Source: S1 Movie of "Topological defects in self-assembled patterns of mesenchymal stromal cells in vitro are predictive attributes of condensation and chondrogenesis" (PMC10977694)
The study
The authors grow human bone marrow-derived MSCs from several adult donors as flat cultures on plastic or glass, image them, and ask whether features of the whole cell population, rather than of single cells, can serve as an early measure of how well a batch will form cartilage.

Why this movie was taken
It is the basic live description of the culture, before any fixing or staining. Cells were seeded very sparsely (100 cells per square cm) in a glass-bottom dish on a stage-top incubator. Label-free phase contrast, 10X objective; no fluorescent marker. Images were captured every 15 min for 14 days; the printed clock (in days) suggests about 2.25 h between movie frames. Left: stitched overview, with a yellow box. Right: the boxed region enlarged. Black means not imaged: the tile grid was 2x2 at first, 3x3 from day 4, 4x4 from day 8 and 5x5 from day 12, so the imaged area grows in steps. No scale bar.

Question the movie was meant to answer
How do the number, arrangement and movement of the cells change, if at all, over two weeks of culture?

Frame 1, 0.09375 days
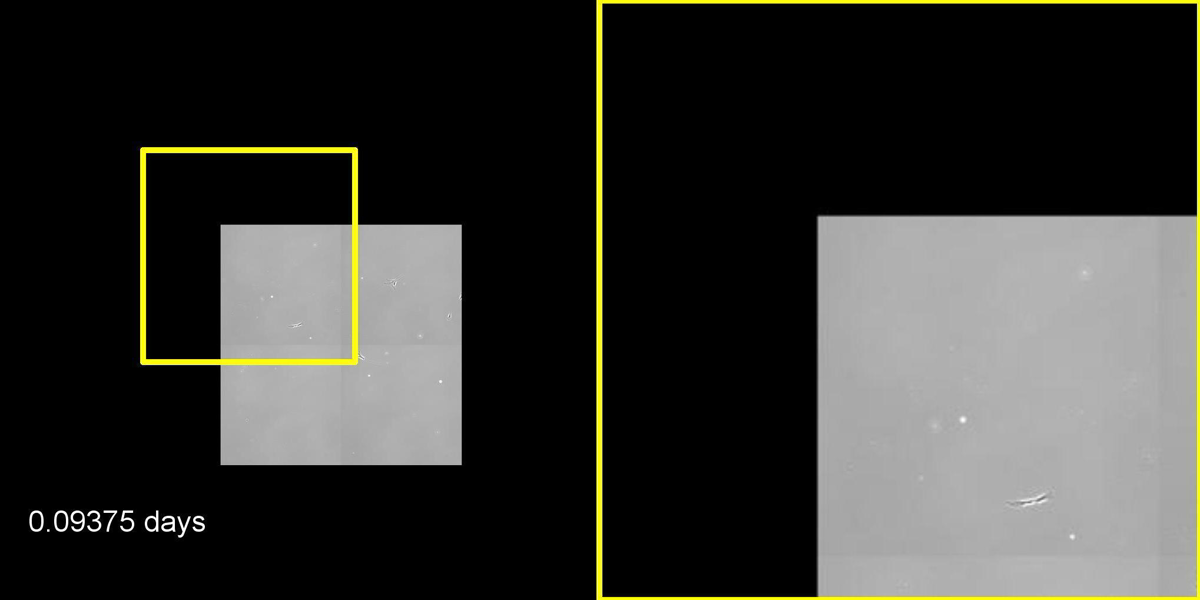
Human marrow MSCs are adherent, fibroblast-like cells. They grip the surface through integrin-based adhesions, crawl by pushing out actin-rich protrusions and contracting the cell body behind them, and round up to divide. At 100 cells per square centimetre, each founder has almost no neighbours, so early behaviour must come largely from single cells and whatever they secrete or lay down as matrix. In other sparse MSC cultures, some founders divide repeatedly into colonies while others stay quiet, and crowding later brings contact, alignment and slower movement. Two weeks of filming can show whether this population does the same, and whether any order emerges from division, migration or both.

About two hours into the record, the culture is at its founder stage, with mostly bare substrate and only a few scattered objects. In the enlarged region, one attached cell has already spread into a thin spindle, so it has adhered and polarised; its doubled outline could also be two cells lying side by side, perhaps recent sisters. The small, bright, round bodies are probably unspread or dead cells, or debris, which phase contrast alone cannot separate. There is no colony or shared alignment yet, and one frame cannot reveal movement.

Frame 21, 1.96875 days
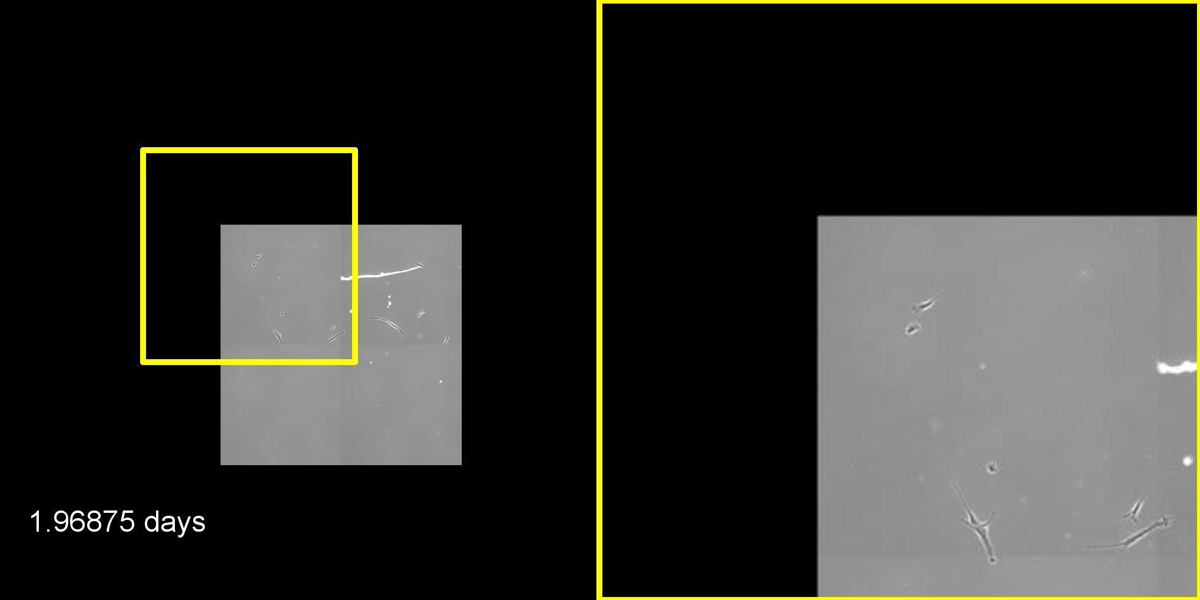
The founders have begun to multiply and disperse: the enlarged region goes from one doubled spindle to about eight attached cells in under two days. By day 0.19 the spindle draws out end to end, and by 0.28 two separate cells stand apart, so it was probably a pair of sisters. A third cell, first lying just outside the region, crawls in by about 0.3 days and reaches the inner sister, so migration also contributes.

These two neighbours are replaced near day 1 by two bright, rounded bodies, and by 1.2 days four spread cells occupy the spot. The round pair was therefore probably two mothers in mitosis together, rather than two daughters. The outer sister had already given two cells by day 0.94, and one of its line rounds up at day 1.59 and leaves two short cells by 1.78.

Likely sisters separate rather than forming a tight colony. Spindles and a branched cell point different ways, with no shared alignment, as expected when neighbours rarely touch.

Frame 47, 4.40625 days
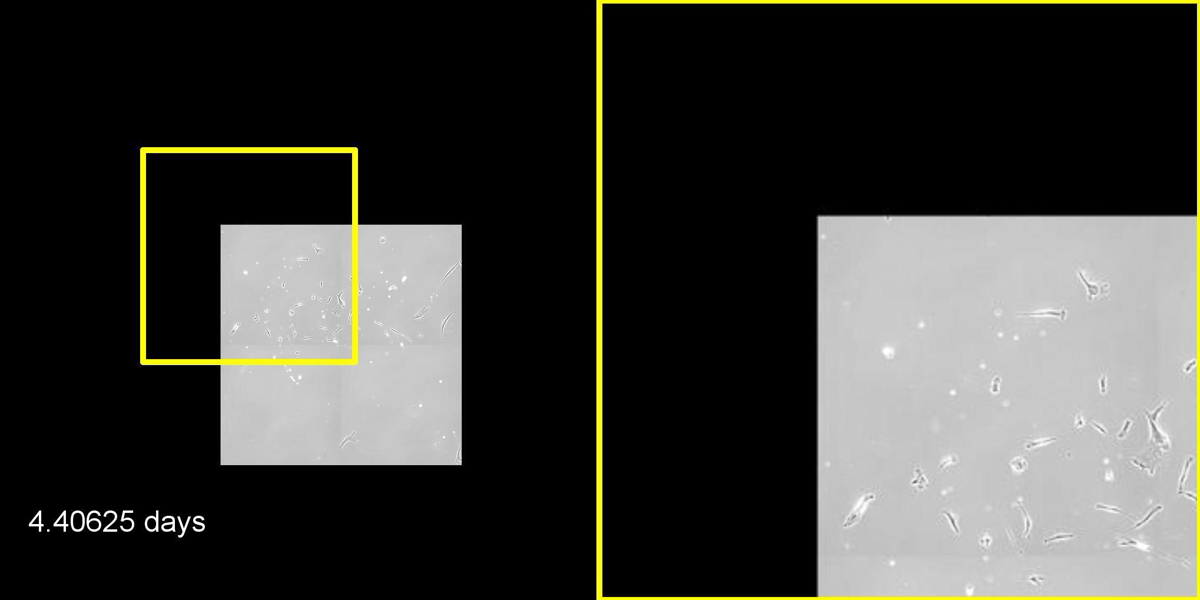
The MSCs are now proliferating strongly while their progeny keep crawling apart, building a loose, scattered colony. In the same imaged area of the enlarged region, about eight attached cells become roughly 25, equivalent to about 1.6 doublings in 2.4 days if all were born locally. The rise is uneven: roughly eight to ten cells through day 3.2, the low teens by day 4, then a jump within nine hours. Many of the newest cells are short and close to others, so related cells probably divided at similar times; in other marrow colonies, divisions are also more synchronous than chance predicts (PMC13473582). Some gain is immigration: a broad, ruffled cell appears at the inner side of the region at day 4.2 and moves farther in. Bright, rounded bodies could be mitotic or dying cells.

Cells alternate between long spindles, branched forms and compact ruffled shapes, as expected when protrusions compete and polarity is repeatedly reset. Neighbours now come closer toward the middle of the overview, yet their axes still point in different directions. Much of the lower overview remains sparse, so growth is patchy. Division is outpacing dispersal there, but crowding has not yet produced alignment.

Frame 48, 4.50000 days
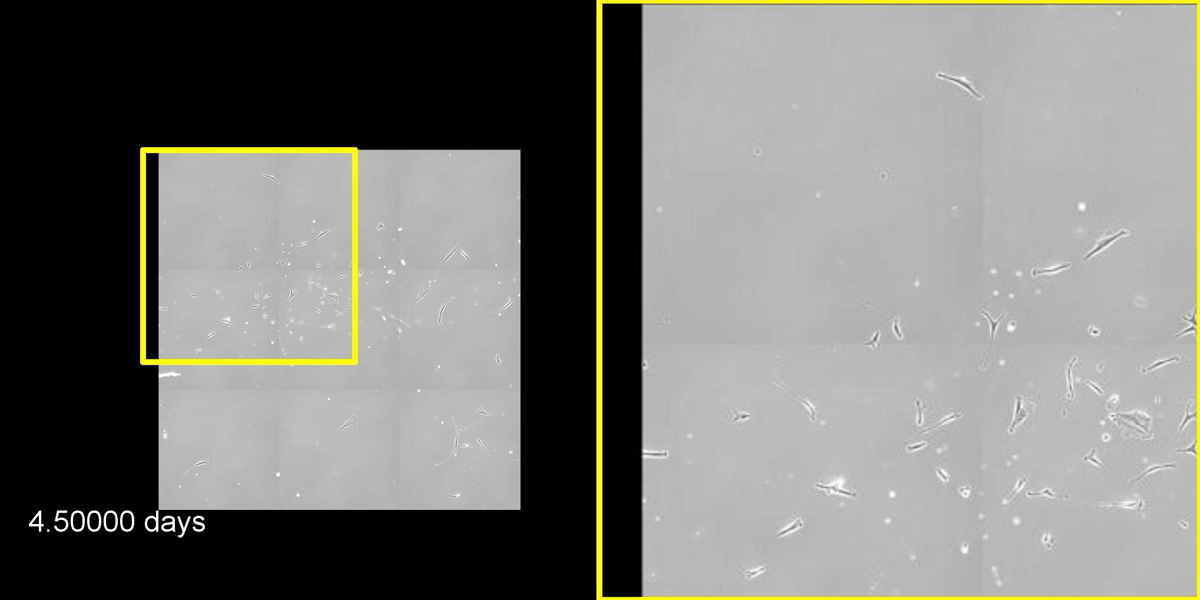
The MSC colony adds at least one probable division in this interval, while most cells make short moves and reset their shape. At the colony's outer edge, the large, bright, rounded cell seen about 2.25 h ago is gone, and two short, adjacent cells occupy almost the same place once the view's small shift is allowed for. They are probably daughters that have re-attached and begun crawling apart, so that bright body was more likely mitotic than dying. Nearby, a branched cell has drawn out into a spindle, and other cells have shortened or branched close to where they were, as expected when protrusion and contraction keep resetting polarity.

The other apparent gains come from wider imaging. A handful of attached cells already lie just past the old outer edge, level with the colony, so cells have probably been crossing that edge. Farther out the new ground is largely bare, with a lone spindle, so no large pool of incomers waits there and local proliferation remains the likelier main source. A smaller, separate group in the lower overview suggests another productive founder. There is still no common alignment.

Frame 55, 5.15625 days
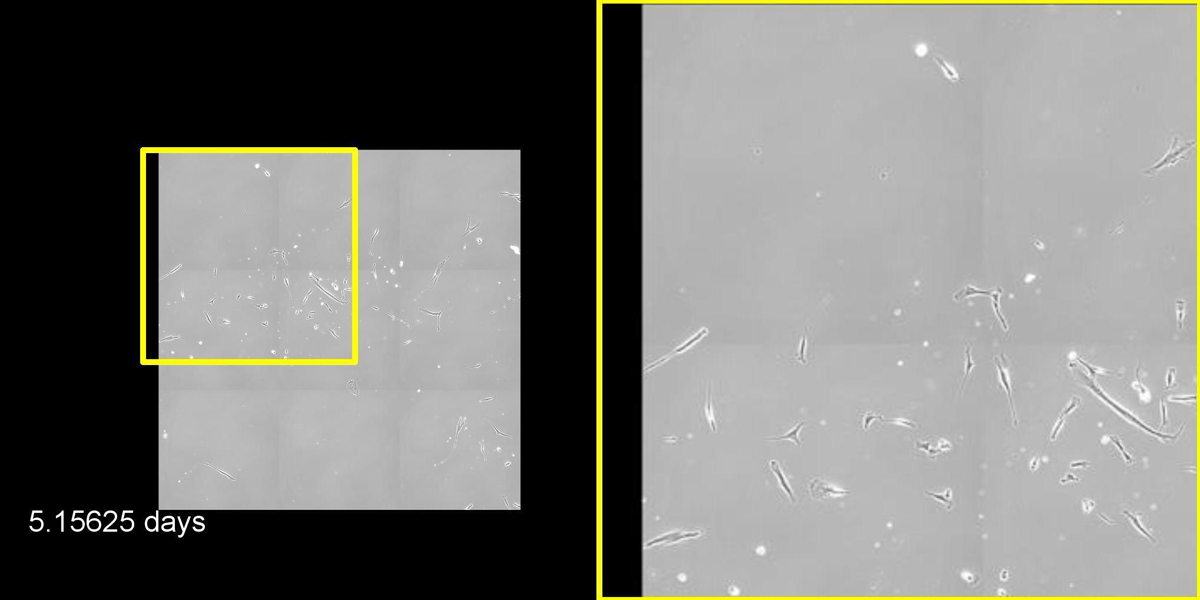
The MSC colony is still dividing, but its cell number in the enlarged region barely rises, staying at roughly 30, so daughters are probably crawling out about as fast as they are born, with some death possible. Two bright, rounded cells at 5.06 days are each replaced, 2.25 h later, by short, adjacent pieces, which are probably daughters re-attaching. Another bright body inside the colony could be mitotic or dying.

The clearest change is in the broad, ruffled cell on the colony's inner side. It more than doubles its length, mostly by 4.97 days, and then holds a long, straight form almost in place. Protrusion probably became confined to its two ends, where firm adhesions held tension along parallel actin bundles without either end letting go, though two overlapping cells cannot be excluded. Smaller neighbours meanwhile relocate and change shape between frames, so the population mixes slow, large cells with fast, small ones. Shared alignment is still absent.

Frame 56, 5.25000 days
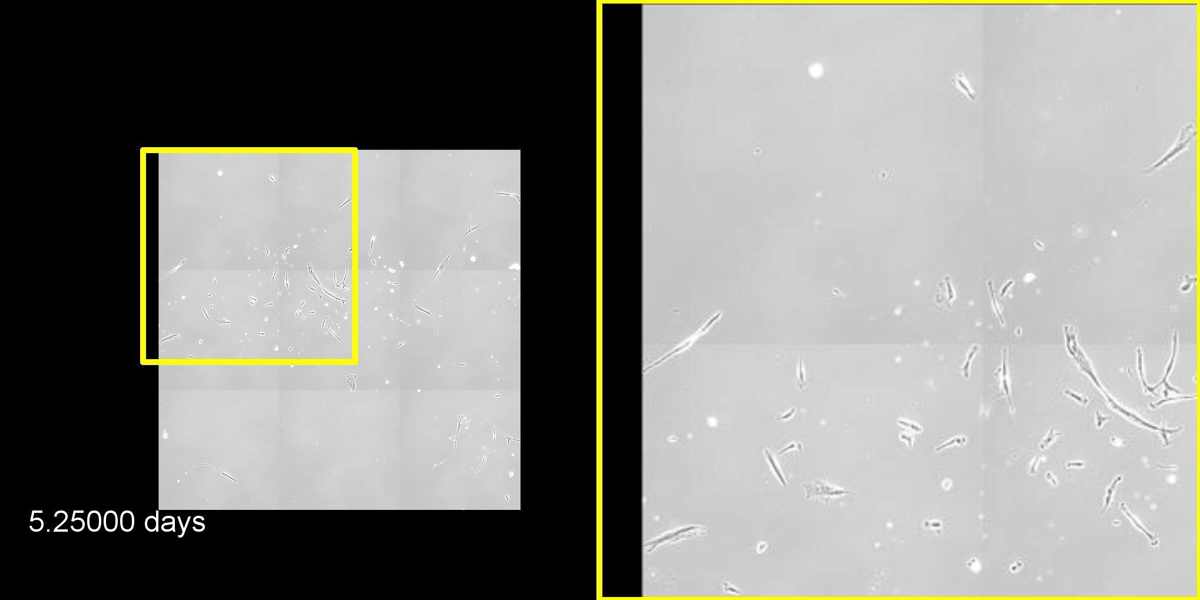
The MSCs keep dividing and spreading, with little net gain in number. At the colony's outer side, a spindle is replaced in place by a bright, rounded body, as expected if it has released most of its adhesions to enter mitosis, though death remains possible. Nearby, a branched cell gives way to two short cells, perhaps daughters. The bright cluster beside the long cell is gone, and thin, curved cells now occupy that spot, probably after re-spreading.

The long cell is no longer fixed at both ends: its lower end holds while the upper reaches further and the body bends. Renewed protrusion at one end probably explains this, although a neighbour joining end to end could look similar.

Far from the colony, a bright round body shifts several cell lengths while the attached cell beside it barely moves. It is probably a loose, dead cell, so not every bright body here is mitotic. The colony still shows no shared alignment.

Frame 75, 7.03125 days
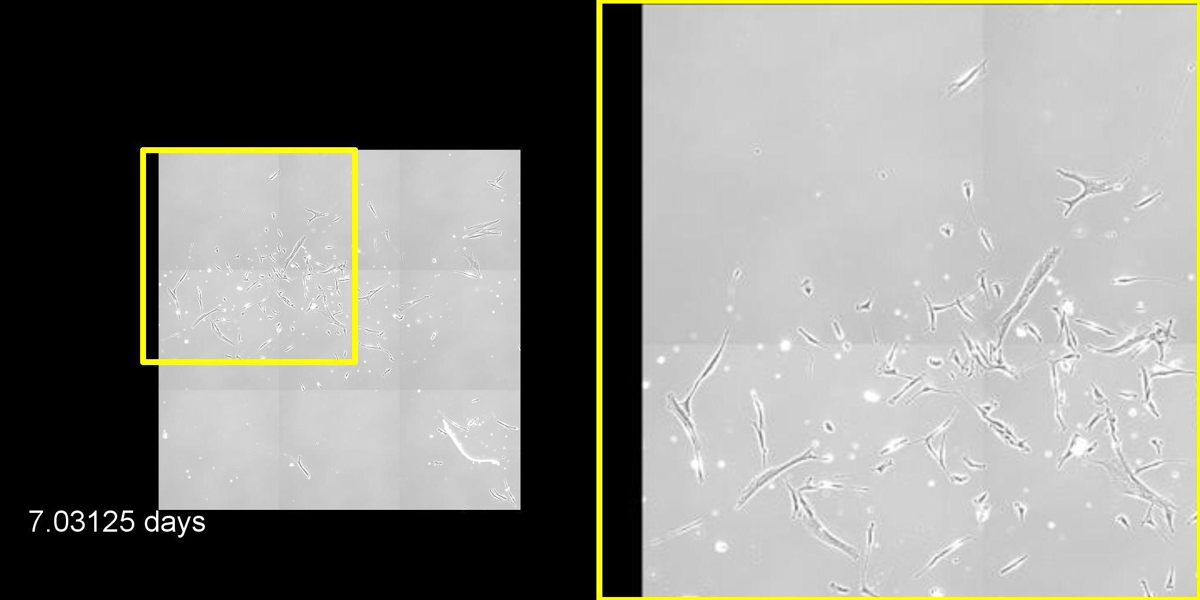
The MSC colony has resumed net growth and is beginning to crowd: attached cells in the enlarged region roughly triple, from just over 30 to about 50 by day 6 and nearly 100 by day 7. Division is probably outpacing outward crawling again, since the extra cells are mostly small and concentrated inside the colony. Its edge also advances onto bare substrate. From about 6.5 days, many cells touch or overlap in branching chains, and a few neighbours lie parallel, but axes still cross, so contact precedes any shared order.

The long cell does not keep its form. Near its place, broad, branched shapes appear around days 5.8 to 6.5, then long ones again; overlap prevents certain tracking, but large cells evidently remodel their adhesions too. The lone cell far from the colony reshapes almost in place without visibly dividing, in keeping with a quiet founder. A bright clump that appears at day 6.19 persists and shifts only slowly, too long for ordinary mitotic rounding, so it is probably dead cells or debris.

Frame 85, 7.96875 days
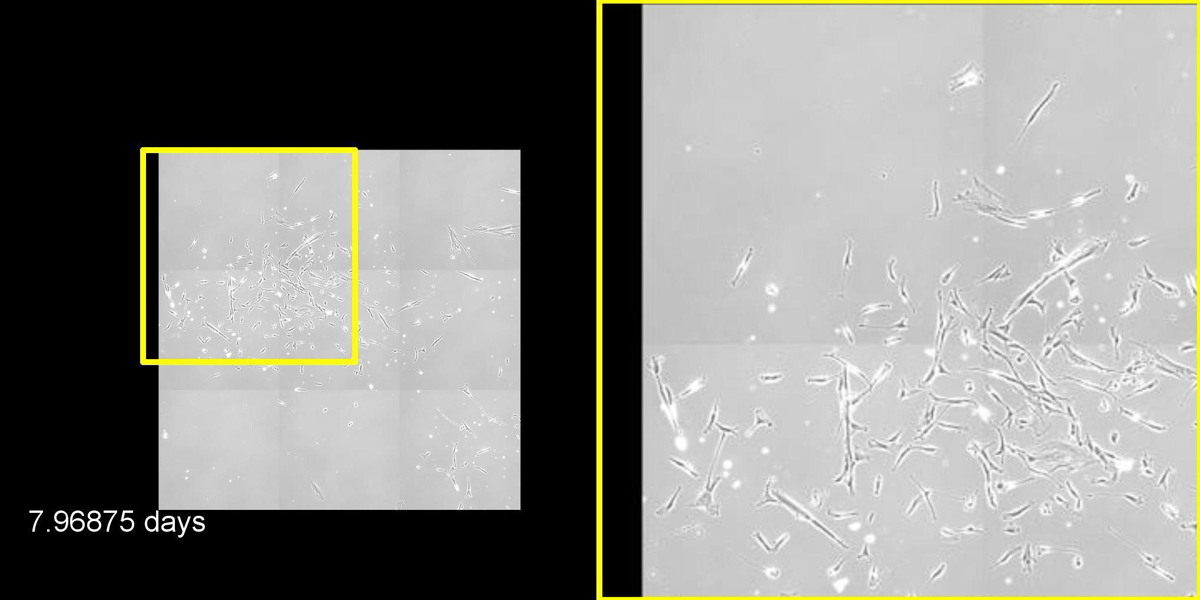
The MSC colony keeps growing and now fills in as well as spreads: attached cells in the enlarged region rise from nearly 100 to roughly 140, most of them small, so division probably still dominates. Inside the colony, cells link into a branching mesh. Short parallel runs form, but they lie mostly crosswise around days 7.7 to 7.8 and more diagonally by 7.97, so contact probably guides neighbours only briefly while each keeps repolarising.

Size and mobility still go together. The large elongated cell, or overlapping cells, stays in place while its upper end fans out and narrows, and smaller cells gather at its lower end. By contrast, a small cell leaves the colony, reaches the lone outlying cell by day 7.4, then crawls past it. The lone cell barely moves.

The persistent bright clump is gone between days 7.31 and 7.41, while a large loose fibre in the overview shifts and then leaves by 7.5. Both were probably unattached material carried off by moving medium, supporting debris rather than mitosis.

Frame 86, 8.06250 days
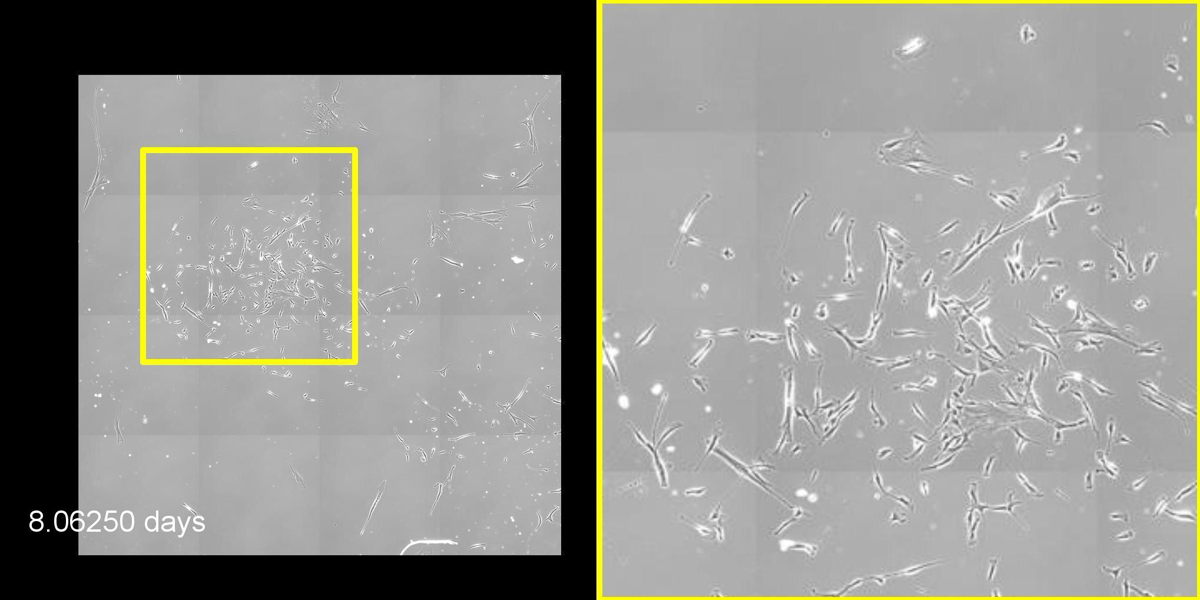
The MSC colony turns over locally without a clear net gain; most of what looks new was already there and enters view because the imaged area widens at day 8. Once the view's shift is allowed for, small cells have changed place and shape, and the branching mesh still holds only short parallel runs. The large elongated cell near the colony's lower edge stays put, again pairing size with slow movement.

The lone outlying cell has drawn into a compact, brighter, elongated body. It may be retracting its protrusions, or beginning or finishing a division; if two cells emerge, the "quiet founder" reading will fail.

The newly visible ground contains a separate compact group of crossing and parallel cells, very long thin cells, and more of the lower group, which is larger than it first appeared. Several founders have therefore probably proliferated, giving groups that differ in density and cell shape, perhaps because founders differ in size, age or motility. Bare gaps still separate many of them.

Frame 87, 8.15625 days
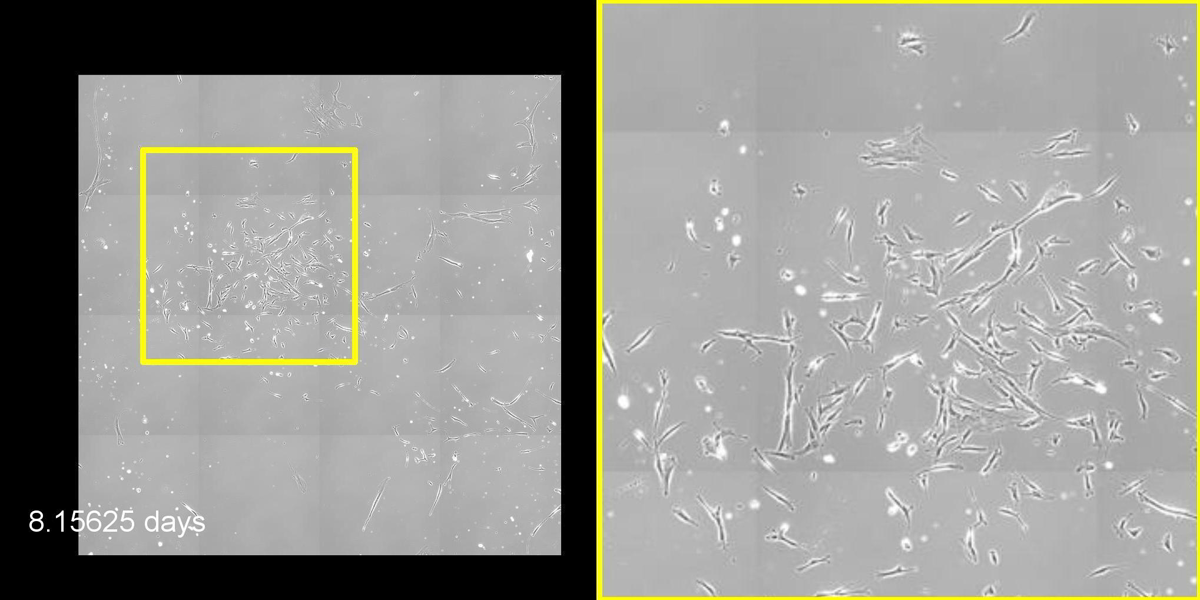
The MSC colony is rearranging its contacts rather than clearly growing. The large elongated structure near its lower edge, long the least mobile, gives way within about 2.25 h to a compact, ruffled, bright clump at its upper end. Its lower adhesions probably let go and actomyosin tension pulled the body back. Two spindles lying nearby along similar diagonals make it possible instead that overlapping cells have separated. Large size therefore does not guarantee a fixed position.

Inside the colony, a vertical end-to-end chain breaks up, while a long vertical spindle holds and now meets a horizontal chain at its top. Several cells newly lie side by side along a diagonal, but neighbouring chains still cross, so alignment remains local and may not last.

A cluster of bright, rounded bodies appears in the lower colony, either mitotic cells or loose dead ones. The lone outlying cell re-spreads into a short, ruffled form almost in place. Two daughters cannot be resolved, so its division remains unproven.

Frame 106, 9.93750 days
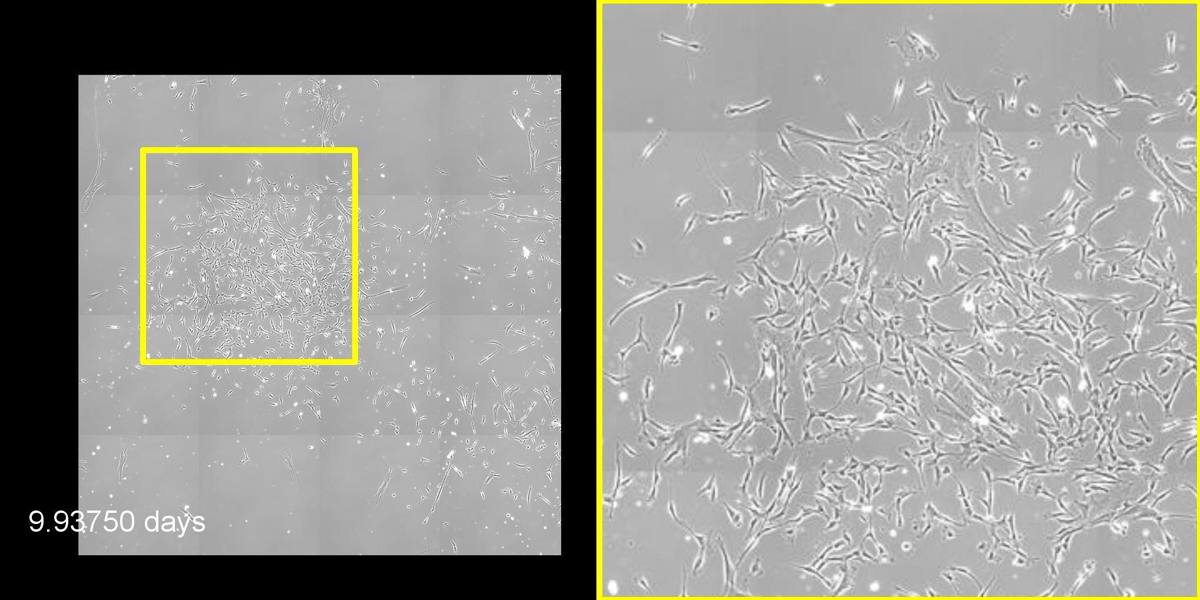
The MSC colony makes its largest gain so far: attached cells in the enlarged region rise from roughly 140 to around 550, about two doublings in 1.8 days, near the 20 h division time reported for other marrow colonies (PMC13473582). Small cells supply most of the gain, so division probably dominates. Interior gaps shrink but many remain at day 9.94, when cells cover about half the region. The margin also advances, while a separate group farther out thickens and much ground elsewhere stays sparse, so growth remains patchy.

Crowding brings larger streams, but they keep shifting, and alignment over several cell lengths shows no net rise. An arc of parallel cells at day 8.72 dissolves, and diagonal streams along one flank around days 9.38 to 9.66 are partly broken up by 9.94, when cells line up most clearly nearer the centre. Contact probably steers neighbours along shared axes, while division and crawling keep disturbing them.

The long vertical spindle holds its place until about day 9.09, then is lost among neighbours. The outlying cell repeatedly brightens and partly flattens almost in place, always keeping short protrusions and never visibly dividing, which favours a quiet, living founder over one held in mitosis.

